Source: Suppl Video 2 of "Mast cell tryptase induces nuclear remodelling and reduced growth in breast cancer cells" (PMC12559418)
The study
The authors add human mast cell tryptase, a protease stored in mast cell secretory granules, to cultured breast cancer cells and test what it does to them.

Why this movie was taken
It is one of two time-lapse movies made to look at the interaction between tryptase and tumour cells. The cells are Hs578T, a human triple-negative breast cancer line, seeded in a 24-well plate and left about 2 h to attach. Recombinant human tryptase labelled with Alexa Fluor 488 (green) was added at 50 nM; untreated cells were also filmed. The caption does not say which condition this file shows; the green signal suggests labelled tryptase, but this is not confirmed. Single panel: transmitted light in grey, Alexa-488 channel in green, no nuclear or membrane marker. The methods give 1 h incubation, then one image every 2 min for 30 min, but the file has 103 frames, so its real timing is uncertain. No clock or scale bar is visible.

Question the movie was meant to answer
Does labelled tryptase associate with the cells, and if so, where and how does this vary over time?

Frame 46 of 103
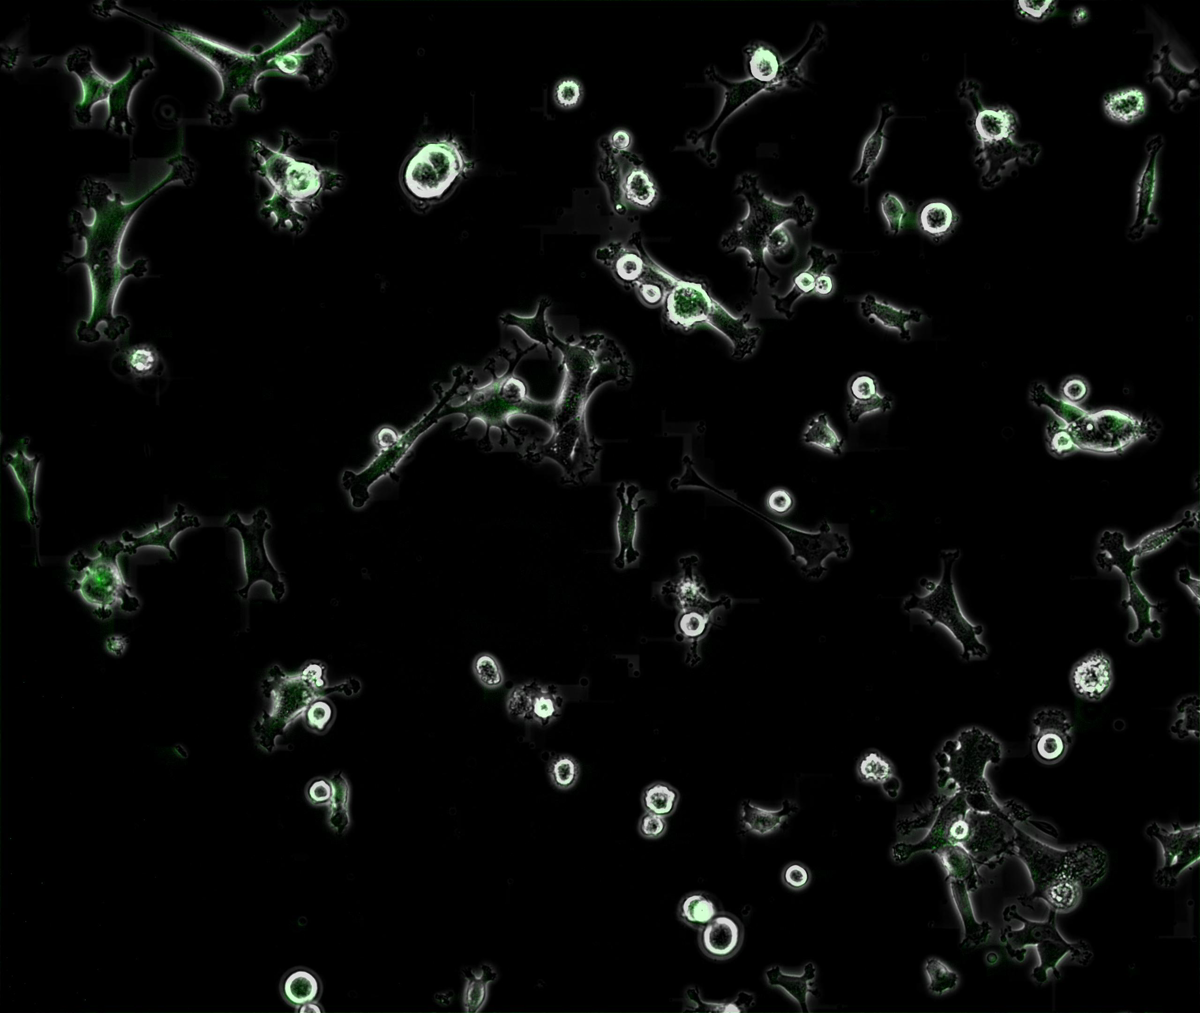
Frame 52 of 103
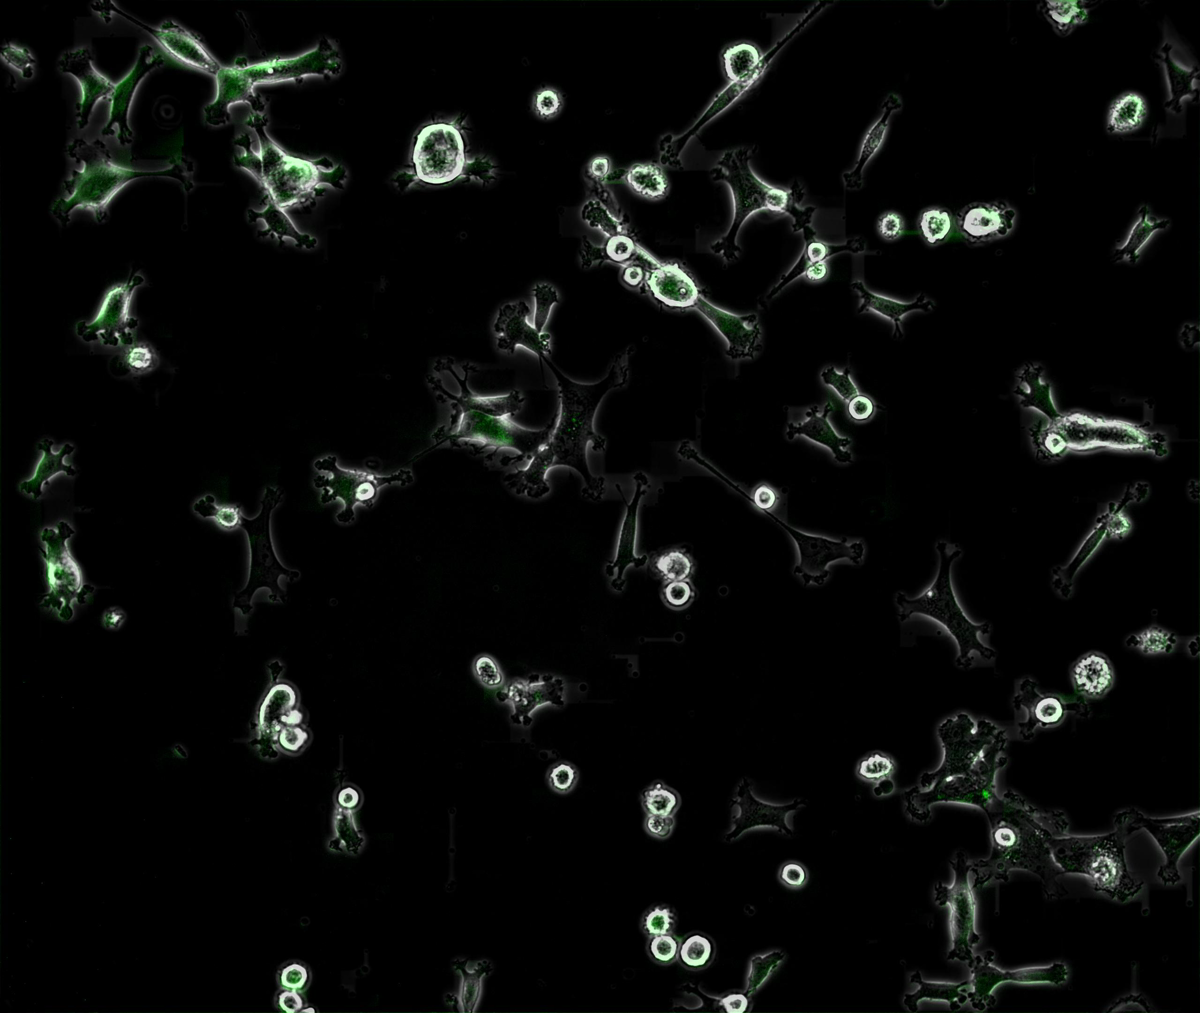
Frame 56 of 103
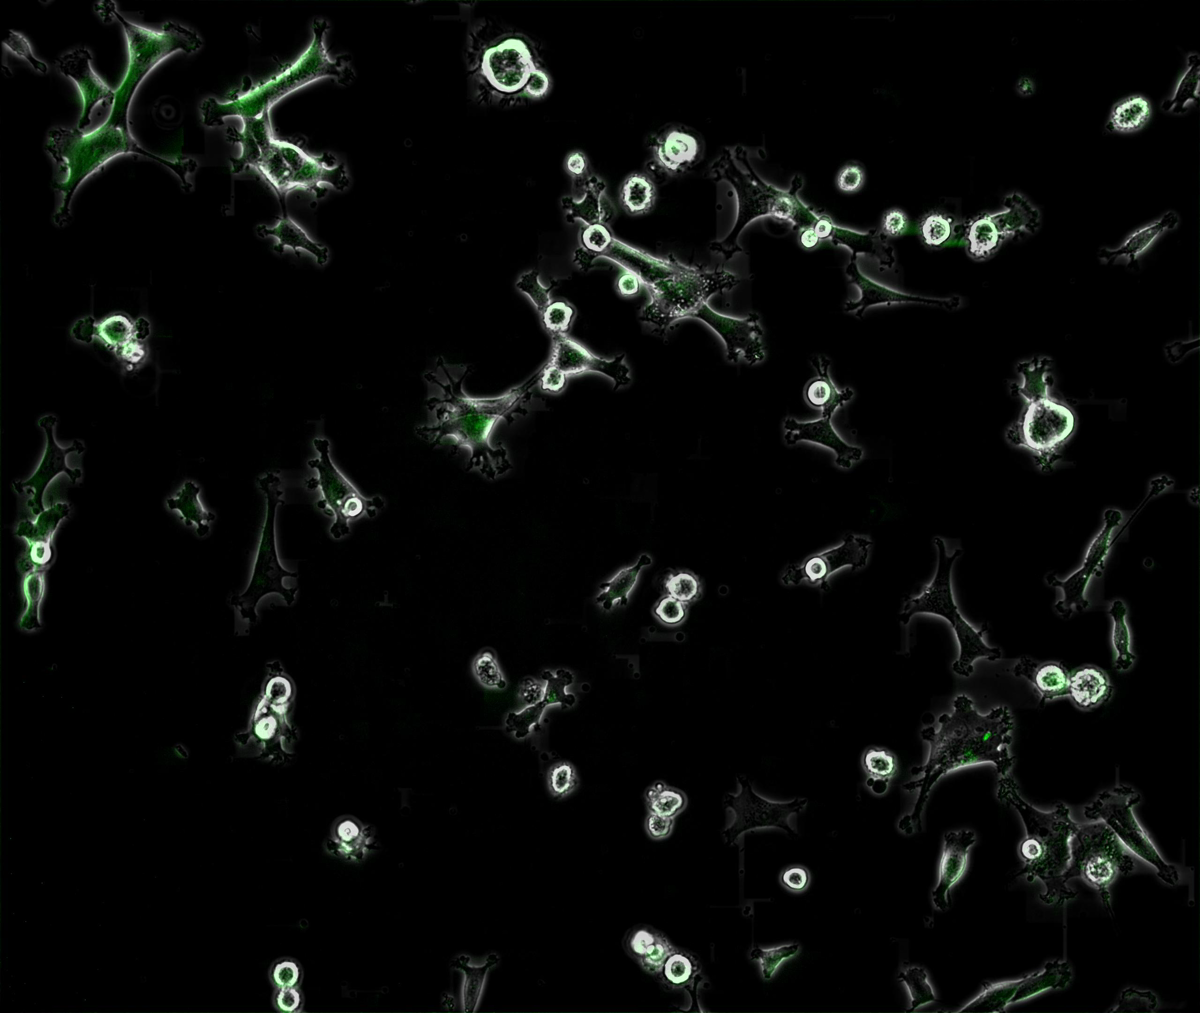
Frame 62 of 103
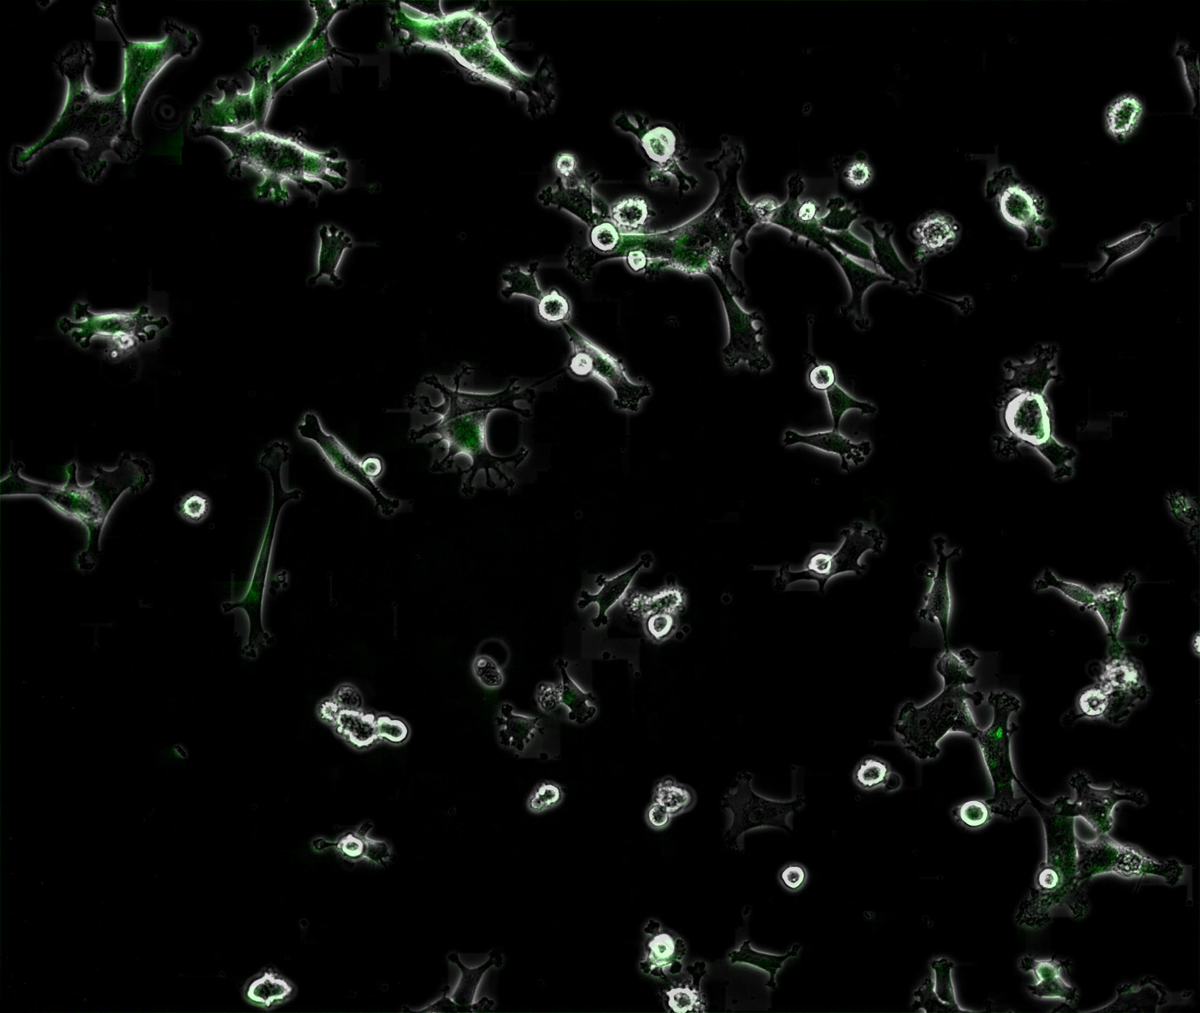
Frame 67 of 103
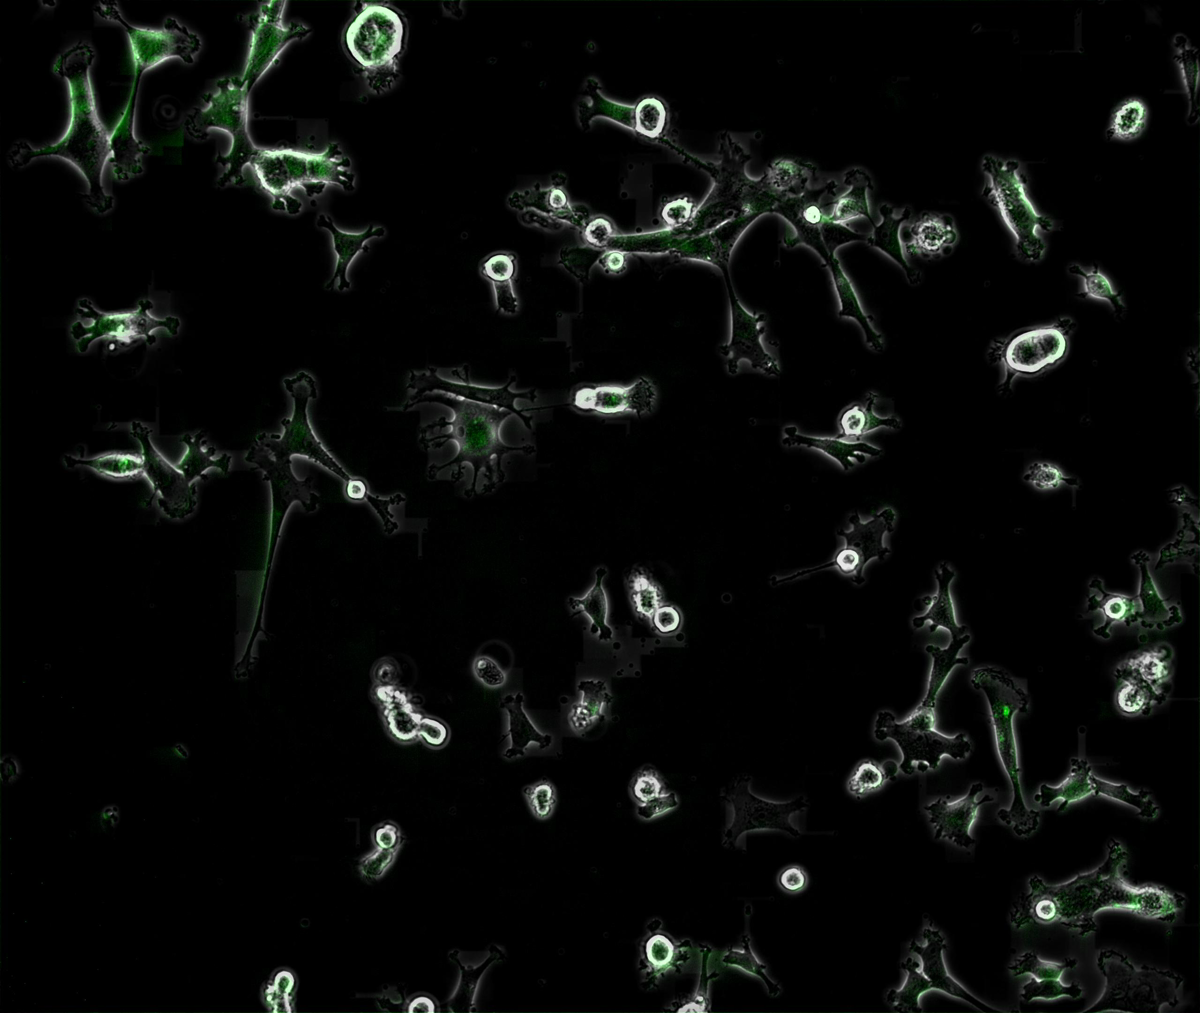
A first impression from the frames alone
Long-lived apparent cell-in-cell union that later yields several spheres. Two large rounded cells press together and become one oval with internal lobes at about frames 43-46. It moves, spreads and rounds as a unit for about 50 frames with a rounded compartment inside. It then shows a bright inner sphere at frames 91-94, several spheres on a flat cell at frame 97, and a cluster of smooth spheres at frame 103. Engulfment with later release would account for both the union and the multiple bodies. Stacking, fusion followed by blebbing, or death with large blebs are alternatives. Entosis is known after matrix detachment and in poorly adherent tumour cells; seeing entry and possible exit of one pair would be uncommon.

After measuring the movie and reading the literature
Rounded cells merge outlines, later break apart
In one group of cells in this movie, two rounded breast cancer cells press into one smooth body of about their combined size and much later the body breaks into several spheres; whether they only clumped tightly, fused, or one swallowed another cannot be told without membrane and nuclear labels.

What cannot be decided comes first: there are no membrane or nuclear labels, z-stacks or viability dye, so engulfment, fusion and tight clumping cannot be separated, and the role of tryptase is untested.

The event itself is seen. Two unrelated rounded Hs578T cells, followed separately beforehand, meet at frames 39-40. They share an outline with a straight septum at 41-43 and become one oval by 44-45; two lobes show at 46, and one outline thereafter. Its size is near the sum of the two: about 44 + 41 against 76-87 thousand cubic pixels, and 83-86 at 88-89. Single frames range from 64 to 102, so additivity is approximate. It argues against one cell hidden behind the other.

The first reader missed that cells join serially. One partner came from a flat cell and two round bodies at 14-17, and a small cell joins at 56-58. With a second body at 54-56 this makes four apparent unions in two bodies; size was tested in one. The claimed long-lived inner compartment was not found; a bright disc appears at 87-88. From 91 the body lobes and blebs, and by 100-103 it is four or five bodies. No free cell is seen to arrive, though flat neighbours touch it at 96-99. At 103 the spheres are smaller than either original cell, but at 96-101 single bodies of 34-37 px approach their width, so release of an intact cell is not excluded by size.

The second body is the main argument for clumping: three cells become one outline through 73, show three lobes with septa at 74-79, put out a small sphere, and close again by 84. That is one of two bodies. A single outline here need not mean engulfment. Against clumping, the first body spreads as one spindle at 58-64, and the abrupt lobing of the second could be abortive division. I put clumping at about 45%, fusion 25%, entosis 15%.

Suppl Video 1, probably untreated, showed no such union in sampled views.

The paper reports contraction, clumping and death, and Fig. 3A uses a movie-style frame only for green signal. The nearest opened paper, PMC3409234, films engulfment and expulsion in LIP-expressing breast cancer cells; entosis with escape and HS578T hybrids are also in print. What remains is an unlabelled sequence in one movie whose mechanism is open. Two membrane colours, a nuclear dye, z-stacks and a viability dye, with and without tryptase, would decide.

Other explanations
1) Fusion to a multinucleate cell, then multipolar or failed division or death (about 25%). For: combined size, septum fading at 43-47, spreading as a unit, about three inner outlines at 59-60, rounding at 87-90 before break-up, abrupt trilobing of the second body at 74. Against: two lobes at 46; no nuclei visible; unequal late bodies. 
2) Entosis or engulfment with later release (about 15%). For: rounded cells, combined size, disc inside at 88-92 and outside from 94, and a ring cell of 34 px at 96. Against: symmetrical union with a flat septum, no lasting vacuole or crescent, the disc appears 40 frames later and its sphere is only 15-17 px at 96-97. Uptake of the small cell (22-23 px) at 56 and later release is not excluded. 
3) Simple stacking (about 5%). For: round bodies ride on flat cells in both movies. Against: one outline moving as a unit and combined size. 
4) Death of one large cell with giant blebs, for the late spheres only (about 5%). For: blebbing at 92-95. Against: ring and spiky bodies at 96-101 look cellular. 
5) Other or mixed (about 5%). Reversed cytokinesis of sisters is rejected for A and B.

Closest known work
Nearest opened: PMC3409234 (passages): time-lapse of LIP-expressing MDA-MB-468 breast cancer cells engulfing labelled neighbours and, in Movie S3, expelling one. Same: entry and exit in breast cancer cells. Differs: labelled cells, forced LIP expression. Left as new here: only an unlabelled sequence in Hs578T with labelled tryptase in which cells join one after another and the body later breaks up. 
PMC12559418 (source, opened): same cells and protease; clumping and death, not individual unions. 
PMC3996324 (not opened, abstract opening only): neutrophil cathepsin G weakens attachment and aggregates MCF-7 cells; differs in protease, line and E-cadherin dependence. 
PMC7563411 (opened, passages): entotic inner cells may divide or escape; criteria are crescent nucleus and vacuole, not visible here. 
PMC3646822 and PMC7236176 (opened, passages): HS578T forms spontaneous hybrids with M13SV1 epithelial cells; heterotypic; no filmed fusion in the passages read. 
PMC5505699 and PMC3349023 (not opened, abstracts only): mitotic entosis; osteoclast fusion and fission.

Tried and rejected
Sister cells rejoining: rejected by tracking A and B back. Late spheres arriving from elsewhere: none seen in consecutive wide crops, but flat neighbours touch at 96-99. Splice or drift: none. Loose segmentation merged neighbours; tighter masks used. A saturated-plateau measure of the bright disc returned nothing even where the disc is obvious, so it was discarded. The size census used different thresholds in the two movies (main maximum 2752 px, Video 1 2075 px) and is only suggestive. Volumes of the other three unions were not measured. My earlier statement that no late sphere matched A or B held only at frame 103 and is withdrawn for 96-101.

